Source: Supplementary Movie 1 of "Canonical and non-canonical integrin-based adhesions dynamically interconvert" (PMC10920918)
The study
The authors use live imaging of cultured mouse C2C12 myoblasts to compare types of αVβ5 integrin-based adhesion: focal adhesions, and non-canonical adhesions that lack focal adhesion proteins. The latter include reticular adhesions, also called clathrin plaques, known to help hold cells to the substrate during mitosis.

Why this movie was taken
Earlier work left open whether the adhesions that anchor cells during mitosis are associated with clathrin. The cells stably express mRFP-clathrin light chain and β5 integrin-iRFP; they also carry EGFP-tagged endogenous stonin1, which is not shown here. Imaging is live TIRF microscopy, which shows only the layer close to the coverslip. Left panel: clathrin (grey). Middle: β5 integrin (grey). Right: merge, clathrin green, integrin magenta, overlap white. The inset at lower left of each panel enlarges the boxed area. One frame per 10 min, 0 to 400 min (clock printed). Scale bar 10 µm.

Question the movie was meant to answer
How are clathrin and β5 integrin distributed at attachment sites before, during and after a cell divides?

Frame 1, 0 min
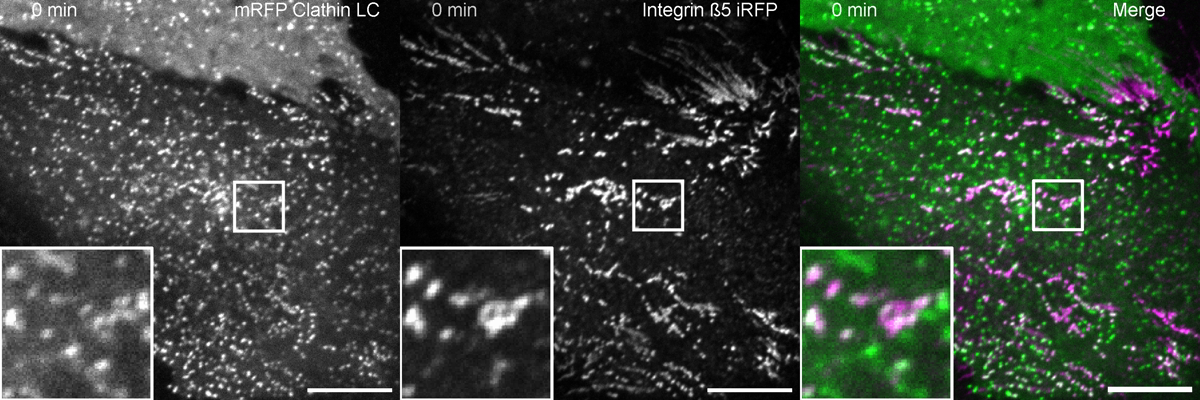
A spread C2C12 myoblast fills most of the field, bordered along its upper edge by a neighbour with a stronger diffuse clathrin signal. It holds on through αVβ5 integrin, which binds matrix ligands such as vitronectin. In focal adhesions, β5 is coupled to actin through proteins such as talin and vinculin. In reticular adhesions, or clathrin plaques, it is instead held in long-lived clusters with flat clathrin lattices and endocytic adaptors. Clathrin also builds small, short-lived pits for endocytosis, so only some of it belongs to adhesions.

The cell appears to be in interphase: it is flat, with broad contact with the glass and no sign of rounding. Its clathrin forms many scattered puncta. A little over half lack obvious β5 and are probably ordinary coated pits. β5 is concentrated in fewer, larger structures. The irregular clusters in the central region partly coincide with clathrin, as expected of plaques, although the ring-like patch in the inset overlaps only incompletely; in other cells, clathrin-free areas within large reticular adhesions are common (PMC10225744).

Shape does not sort the adhesions cleanly. A fan of thin streaks at the neighbour's edge carries little clathrin and may be focal adhesions or fibres left by a moving margin, but elongated β5 streaks elsewhere along the same border are lined with clathrin. No focal adhesion marker is shown to separate them.

Mitotic rounding usually dismantles focal adhesions. The test is which β5 sites persist when this cell divides, and whether clathrin stays with them.

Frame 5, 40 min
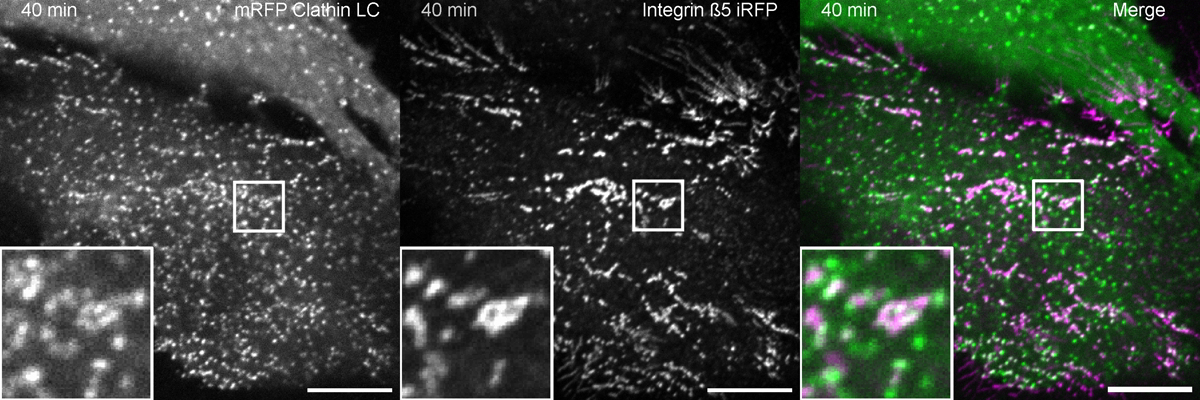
The myoblast is still spread flat and well attached, and its central β5 clusters behave as long-lived anchors while clathrin around them is remodelled. The chain of β5 clusters and the neighbouring ring in the inset keep nearly the same shape and position for 40 min, so the integrin is probably immobilised by bound matrix ligand. Clathrin at the ring is more changeable: patchy and incomplete through 30 min, it now traces much of the outline. That fits clathrin exchanging or assembling on a stable integrin scaffold, but one frame cannot show whether the fuller coat will last. Elsewhere most clathrin puncta rearrange between frames, as expected if many are short-lived endocytic pits, although 10-min sampling cannot follow individual ones.

The border between the two cells is opening. The neighbour's margin draws back along part of it, while the neighbour extends farther down at one end. The myoblast's own upper edge gives way too: β5 clusters there that were well coated at 20 min lie in the gap at 40 min with their β5 in place and most of their clathrin gone. This could be ordinary edge movement or the first local step of rounding; the rest of the cell has not drawn in.

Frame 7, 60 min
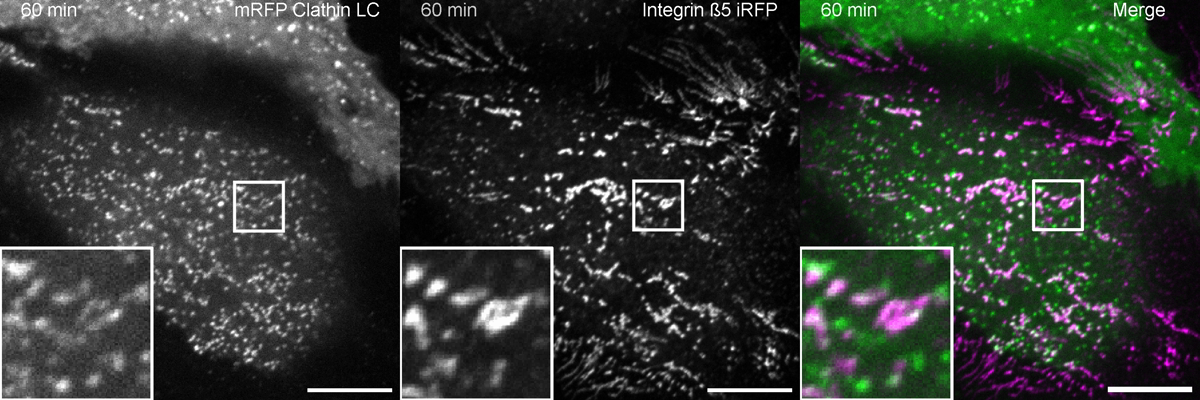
The myoblast is now rounding up, probably on entering mitosis, though no chromosome marker confirms this. At 50 min its clathrin-labelled footprint is drawing in along the border facing the neighbour, and by 60 min it has also retracted from the opposite end and flank, leaving a compact oval. Rising cortical tension probably lifts the margin out of the TIRF layer.

β5 does not follow. Its clusters and peripheral streaks keep almost the same pattern, including outside the shrunken body, so these sites are probably held on thin retraction fibres or left on the substrate. A row near the upper border that carried clathrin at 40 min has kept β5 and lost nearly all its clathrin. Under the body, clathrin still lines some β5 clusters, but the fuller coat on the inset ring did not last: it is dim and broken while the β5 ring is intact.

The neighbour pushes a broad protrusion into the vacated space.

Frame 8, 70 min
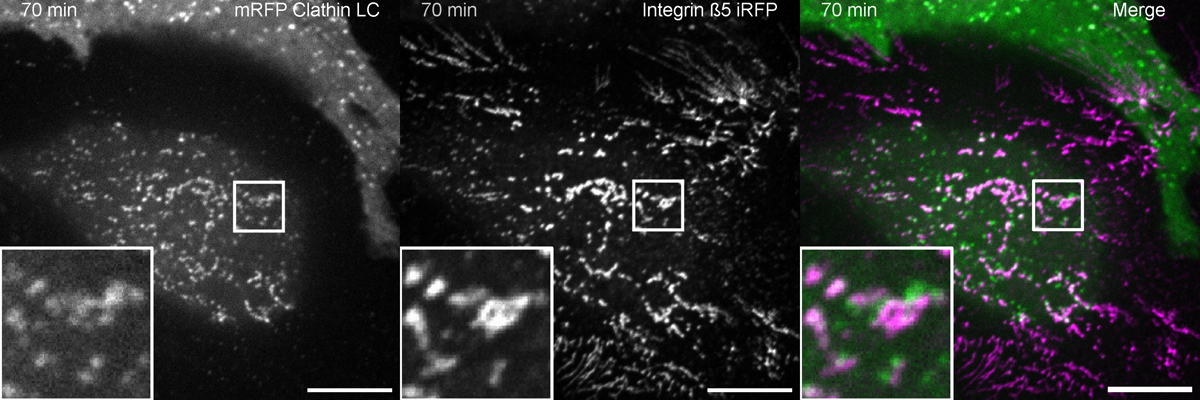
The rounding myoblast keeps drawing its body in, and about two-thirds of the clathrin puncta left at its base now lie on β5 adhesions, up from a little under half at 40 min. Between 60 and 70 min the footprint shrinks again and about a third of its clathrin puncta disappear. The remaining clathrin forms curved chains that follow the central and lower β5 clusters more clearly than before. In other cells, early mitosis stops endocytosis by arresting coated pits as shallow pits at the surface rather than by removing them (PMC3924242). The loss of scattered puncta may therefore owe more to unattached membrane lifting beyond TIRF range, leaving membrane pinned by β5 close to the glass; these frames cannot exclude fewer pits forming.

β5 sites keep their positions. Outside the footprint they persist without clathrin, including an upper row that still carried clathrin at 60 min, so clathrin is not needed to keep β5 in place there over these minutes. They are dimming slightly, whereas some clusters beneath the body have gained β5 since the start. At the inset ring, clathrin remains patchy and offset to one side while β5 stays intact. The neighbour extends its protrusion farther along the vacated flank.

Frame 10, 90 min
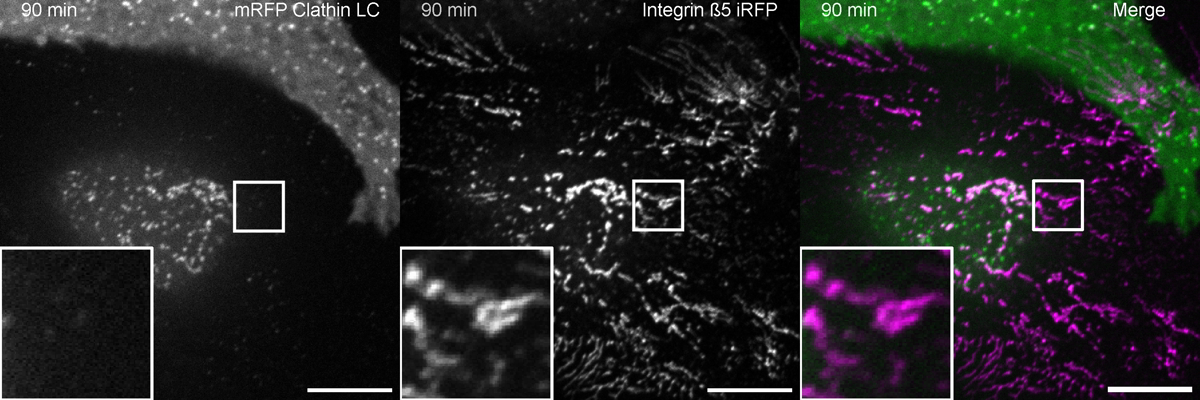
The rounding myoblast is still pulling its base inward, and adhesions at its edge go from clathrin-coated to bare β5 as the body leaves them. At 70 min the lower β5 chains were well coated; by 80 min the margin has passed them and their clathrin is gone. The inset ring keeps only a remnant at 80 min, on the side nearer the body, and it and its neighbours are bare by 90 min. β5 stays in position throughout, though the abandoned sites grow dimmer while those under the body do not, which argues against bleaching. Either the fibres holding them rise slightly from the glass or unbound integrin drains away. Faint lines now join the inset clusters, probably thin retraction fibres tethering the rounded body.

Either the clathrin lattice disassembles, or coat and cytoplasm withdraw while ligand-bound integrin stays in the fibre membrane or on the glass. Loss follows the passing edge while the central arch keeps its coat, so detachment from the cell body probably drives it, rather than a cell-wide uncoating.

Beneath the remaining body, clathrin still traces the central β5 arch and its descending chain. About a third of the puncta there, many toward the far side of the footprint, lack obvious β5, so coated structures unrelated to adhesion persist.

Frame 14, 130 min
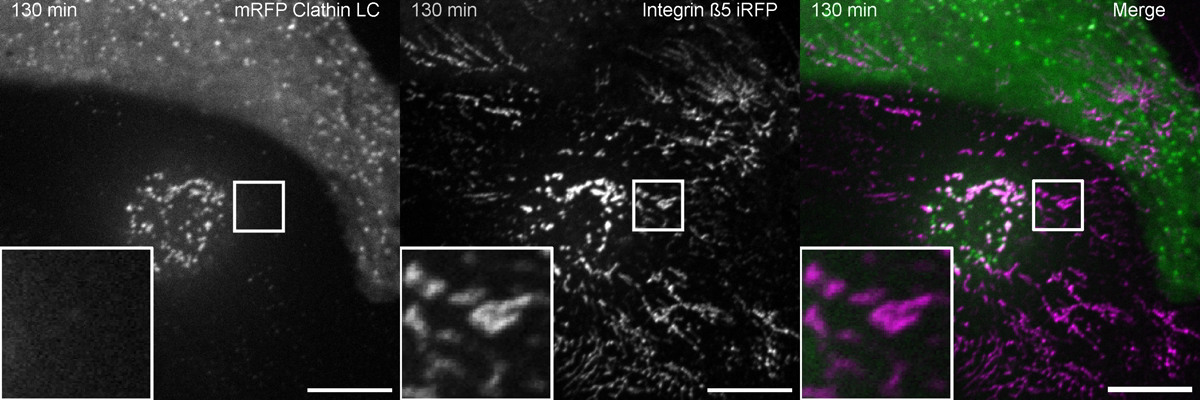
The rounded myoblast now stands on a small, stable base where nearly four-fifths of the remaining clathrin puncta coincide with β5, the arrangement expected if plaques anchor it through mitosis. Retraction is lopsided and then stops: the end away from the inset pulls in mainly by 110 min and the base then keeps its area, while the edge along the β5 arch barely moves, probably because adhesions there resist cortical tension. More than half of the β5-poor clathrin puncta present at 90 min disappear, many with that retreating end, and thin β5 streaks stay behind uncoated.

Within the base, coated structures hold their positions from 110 to 130 min, and several β5 clusters brighten: one on the side opposite the inset and one in the descending chain each gain about a fifth over 90 min. The uncovered inset β5 meanwhile keeps its shape but dims, and remains uncoated. Plaques are therefore maintained and some probably gain integrin during mitosis, though closer contact with the glass would also brighten them in TIRF.

The neighbour advances over abandoned β5 sites without coating them: streaks that were clathrin-lined under the myoblast show almost no match with the neighbour's clathrin. Mere cover by a cell is thus not enough, perhaps because this integrin remains in the myoblast's own membrane fibres. No division is visible yet.

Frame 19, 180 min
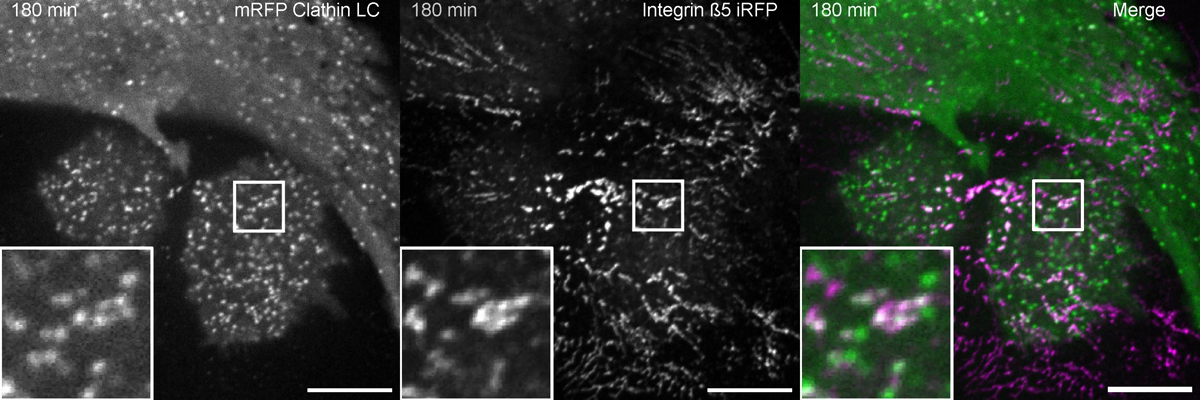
The myoblast divides, and its daughters respread over β5 sites left behind at rounding, putting clathrin back on some of them. The plaque-rich base holds until 150 min. At 160 min the footprint has lengthened, probably in anaphase or early cytokinesis, and clathrin on the arch has dimmed by roughly 40% while the arch's β5 and the surrounding diffuse signal change much less. Uncoating thus probably begins just before the body leaves. By 170 min two daughter footprints lie on either side of the old base, and by 180 min both have spread widely.

β5 keeps its position throughout. With the daughters apart at 170 min, the central arch retains its β5 but only a few clathrin spots; by 180 min the daughters' returning margins have recoated parts of it. In the inset, a clathrin patch appears on the old β5 cluster at 170 min and clathrin lines much of it by 180 min, about as strongly as before rounding, while its β5 brightens again. Clathrin is probably recruited within about 10 min to pre-existing integrin, perhaps as retraction fibres guide respreading.

Half or more of the new clathrin puncta lack obvious β5, consistent with renewed endocytosis, which resumes in late anaphase in other cells (PMC3924242), as well as closer membrane contact. The neighbour extends a narrow protrusion toward the gap between daughters.

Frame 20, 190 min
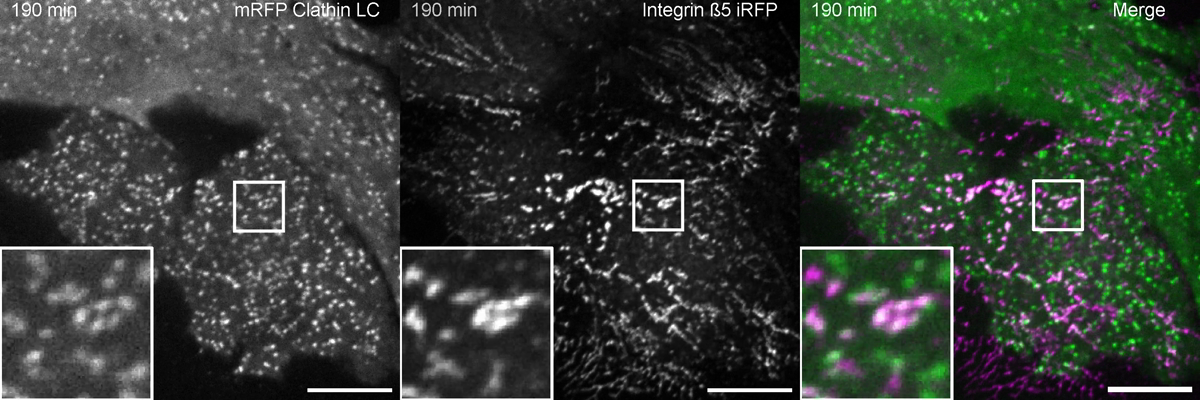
The daughters keep respreading, and clathrin returns to the old central arch. Now that daughter membrane covers most of it again, clathrin on its clusters is back at about its interphase level on both limbs, although the very bright β5 still dominates. In the inset, the coat already regained at 180 min persists and now traces a lobed outline matching the β5 shape. β5 there keeps its shape and has nearly recovered the brightness it lost while uncovered, so the integrin site probably persists as a template on which adaptors and clathrin reassemble within 10-20 min. Clathrin also lines up in a chain along an older β5 row lower down. β5 sites only just reached, such as the row near the smaller daughter's upper margin, are still almost bare, so recoating may lag behind cover.

The larger daughter has spread up to the neighbour's flank, and the two daughter footprints now meet below the arch; whether abscission is complete cannot be seen. Abundant β5-poor clathrin puncta accompany this spreading, more than half of the total, probably ordinary coated pits. The neighbour's narrow protrusion no longer reaches between the daughters, probably because it withdrew.

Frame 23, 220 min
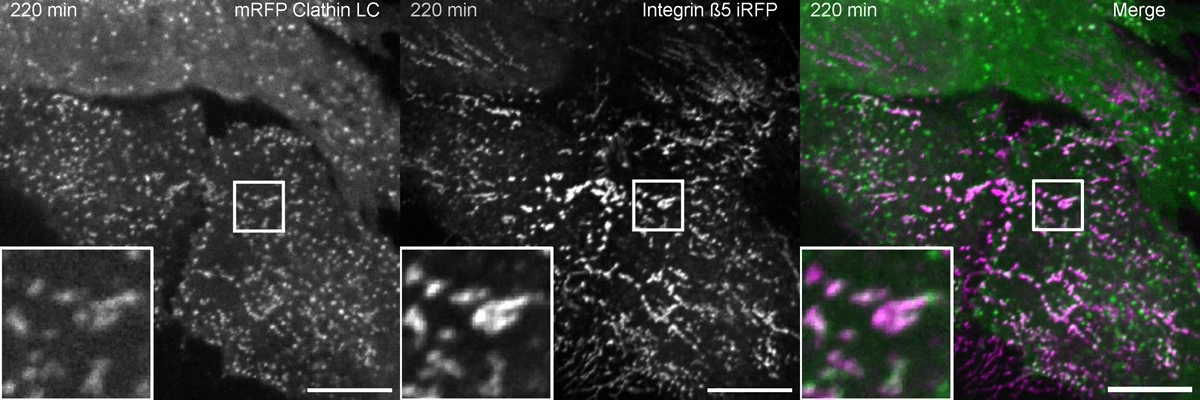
The daughters are consolidating their attachment, returning clathrin to more of the inherited β5 sites at their advancing margins. The smaller daughter advances over the vacated ground to the neighbour's border, mostly by 210 min. A β5 row near that border, bare since rounding, regains clathrin gradually between 190 and 220 min, so recoating there takes tens of minutes. In the inset, the coat persists on the unchanged β5 cluster while unrelated puncta thin out; in both daughters a growing share of clathrin puncta, now half or more, lies on β5.

The arch changes the other way in part. Its limb under the smaller daughter keeps a short curved clathrin chain, but the stretch beside the opening between daughters loses about half its clathrin as membrane draws away, with β5 unchanged.

Both daughters also show more small β5 puncta than at 190 min, probably newly formed or newly delivered integrin sites, though closer membrane contact could reveal them too.

The daughters' contact has shifted: a gap opens below the arch while they now touch at and above it. The neighbour withdraws from the larger daughter's flank, leaving a widening gap, perhaps through contact-induced retraction.

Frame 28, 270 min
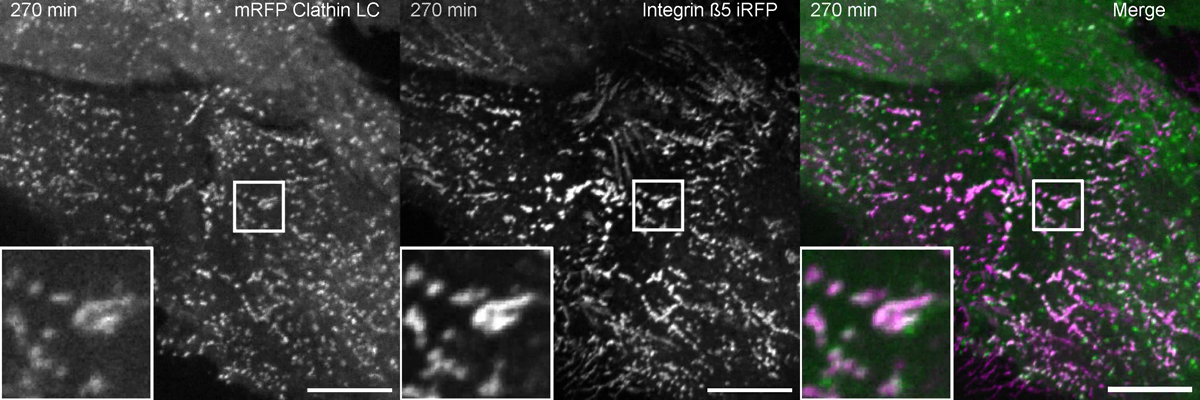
The daughters and their neighbour close into a nearly continuous layer, and clathrin returns to β5 sites as daughter membrane covers them. The gap below the arch closes largely by 240 min. The wedge beside the neighbour's border is still open at 240 min, narrows to a slit by 260 min and is nearly covered at 270 min. β5 clusters still bare in the wedge at 240-250 min carry clathrin by 260 min, in the first frame after cover reaches them, so recoating can follow within about 10 min. The neighbouring row strengthens more gradually from 200 min. The arch stretch between the daughters, which was nearly bare until 260 min, is coated again at 270 min. The neighbour's withdrawal was temporary: it has spread back over the larger daughter's flank.

Established plaques persist: clathrin traces the inset's unchanged β5 loop more completely, and the arch limb under the smaller daughter keeps its curved coat. In the smaller daughter the number of clathrin puncta hardly changes, but about 70% now lie on β5 against half at 220 min, so β5-free pits give way to β5-bearing coated sites.

New long β5 streaks grow between the arch and the neighbour's border. Most have little clathrin and are probably focal adhesions rebuilt under tension, but at 270 min clathrin lines at least one, so shape alone cannot classify them.

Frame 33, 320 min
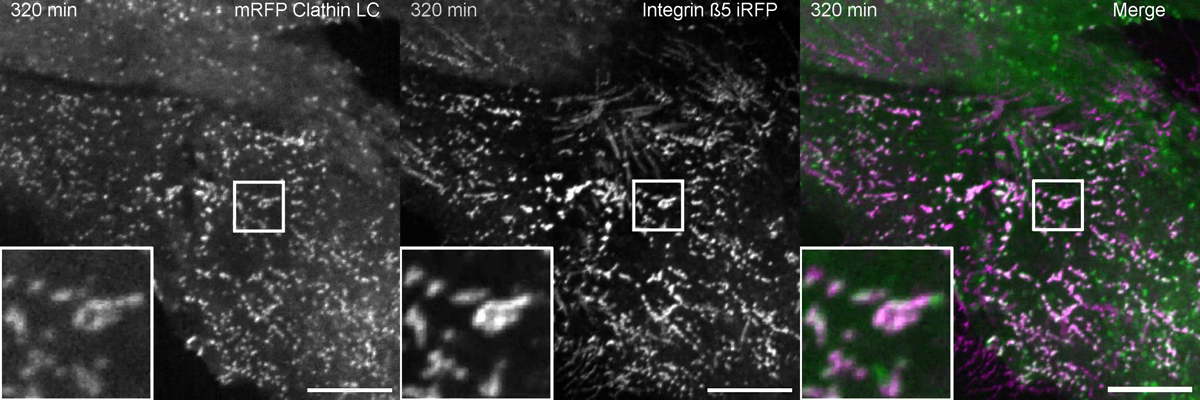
The daughters have settled into interphase-like attachment, and about three-quarters of their clathrin puncta now lie on β5. Coated β5 sites hold their positions: the inset loop stays lined with clathrin although the coat's detail varies, as expected if clathrin exchanges on a fixed integrin scaffold. Coats also persist on both limbs of the arch, on its descending chain and on the row near the neighbour's border, so these inherited sites again behave as plaques.

The long β5 streaks above the arch are less fixed. They multiply and rearrange into a fan, most with little clathrin. The streak lined at 270 min keeps a weaker coat to 300 min, loses most of it by 310 min and is nearly bare at 320 min, although its β5 persists. Clathrin can therefore leave a covered β5 site, perhaps during focal adhesion remodelling, though no focal adhesion marker tests this.

The daughters' contact above the arch still shifts, opening most visibly at 290 min before largely closing. The neighbour's far margin retracts and exposes β5 streaks without clathrin. They were already clathrin-poor beneath it, so this exposure does not show a coat being shed; the neighbour seems to have passed over β5 sites it never coated.

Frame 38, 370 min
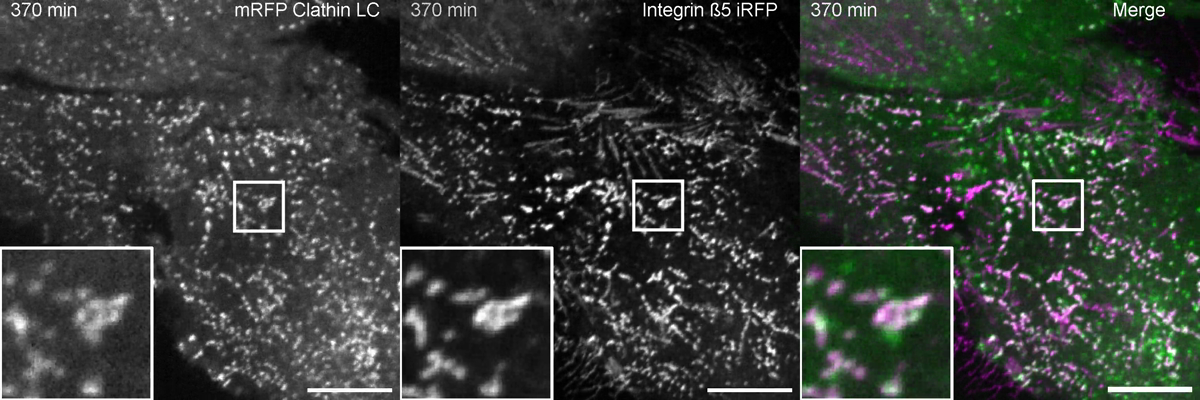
The daughters shift their boundary across the central arch, and β5 adhesions there again lose clathrin as one cell gives way to the other. The arch limb under the smaller daughter is well coated at 330 min and has lost almost all its clathrin by 340 min, when only a slit is visible there and diffuse signal still surrounds it. A gap is open beside it by 350 min and widens by 360 min, while the larger daughter's margin advances over the limb. That limb keeps its β5 but stays uncoated at 360-370 min under the larger daughter, although the arch stretch already belonging to that cell keeps its coat. Cover alone does not sustain a plaque; perhaps this integrin stayed in fibres of the retreating sister. Whether uncoating precedes retraction cannot be resolved at 10-min sampling.

Under continuous cover, the descending chain stays coated, and the inset coat weakens and redistributes before lining the unchanged β5 loop again at 370 min, consistent with clathrin exchange.

Above the arch, clathrin puncta become more numerous and many now bead onto the long β5 streaks. The streak that was bare at 320 min carries clathrin again from 340-350 min. Either coated pits form beside these streaks, or some focal-adhesion-like sites are becoming clathrin-associated; a focal adhesion marker would be needed to tell.

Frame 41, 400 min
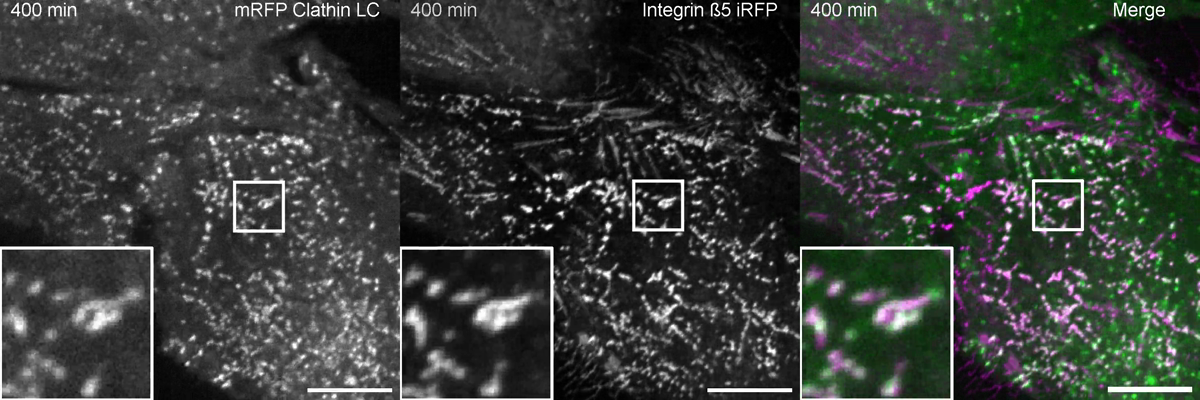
The daughters close most of the gap beside the arch, but clathrin returns to its β5 adhesions only in places. The larger daughter pushes its lobe farther toward its sister, narrowing the gap to a small wedge by 400 min. Under this lobe the arch limb once coated by the smaller daughter remains bare of clathrin although its β5 persists, some 40 min after cover returned. A clathrin spot at the gap edge dims at 380-390 min and brightens again in the same place at 400 min. Coverage therefore does not suffice: adaptors or close contact may be limiting, or this β5 may not lie in the larger daughter's own membrane. A slit above the arch opens at 380-390 min and largely closes by 400 min.

In the inset, clathrin shifts between parts of the loop before lining both the loop and its tail at 400 min, while β5 barely changes. Above the arch, clathrin on the long streaks persists: the recoated streak is still lined at 400 min, so its second coat is less fleeting than its first.

Across the movie, then, many β5 sites outlast their coats through division and some are reused by the daughters. Coated plaques remain under the mitotic body, whereas the retracted periphery keeps β5 without visible clathrin. The movie does not test how much each holds the cell.

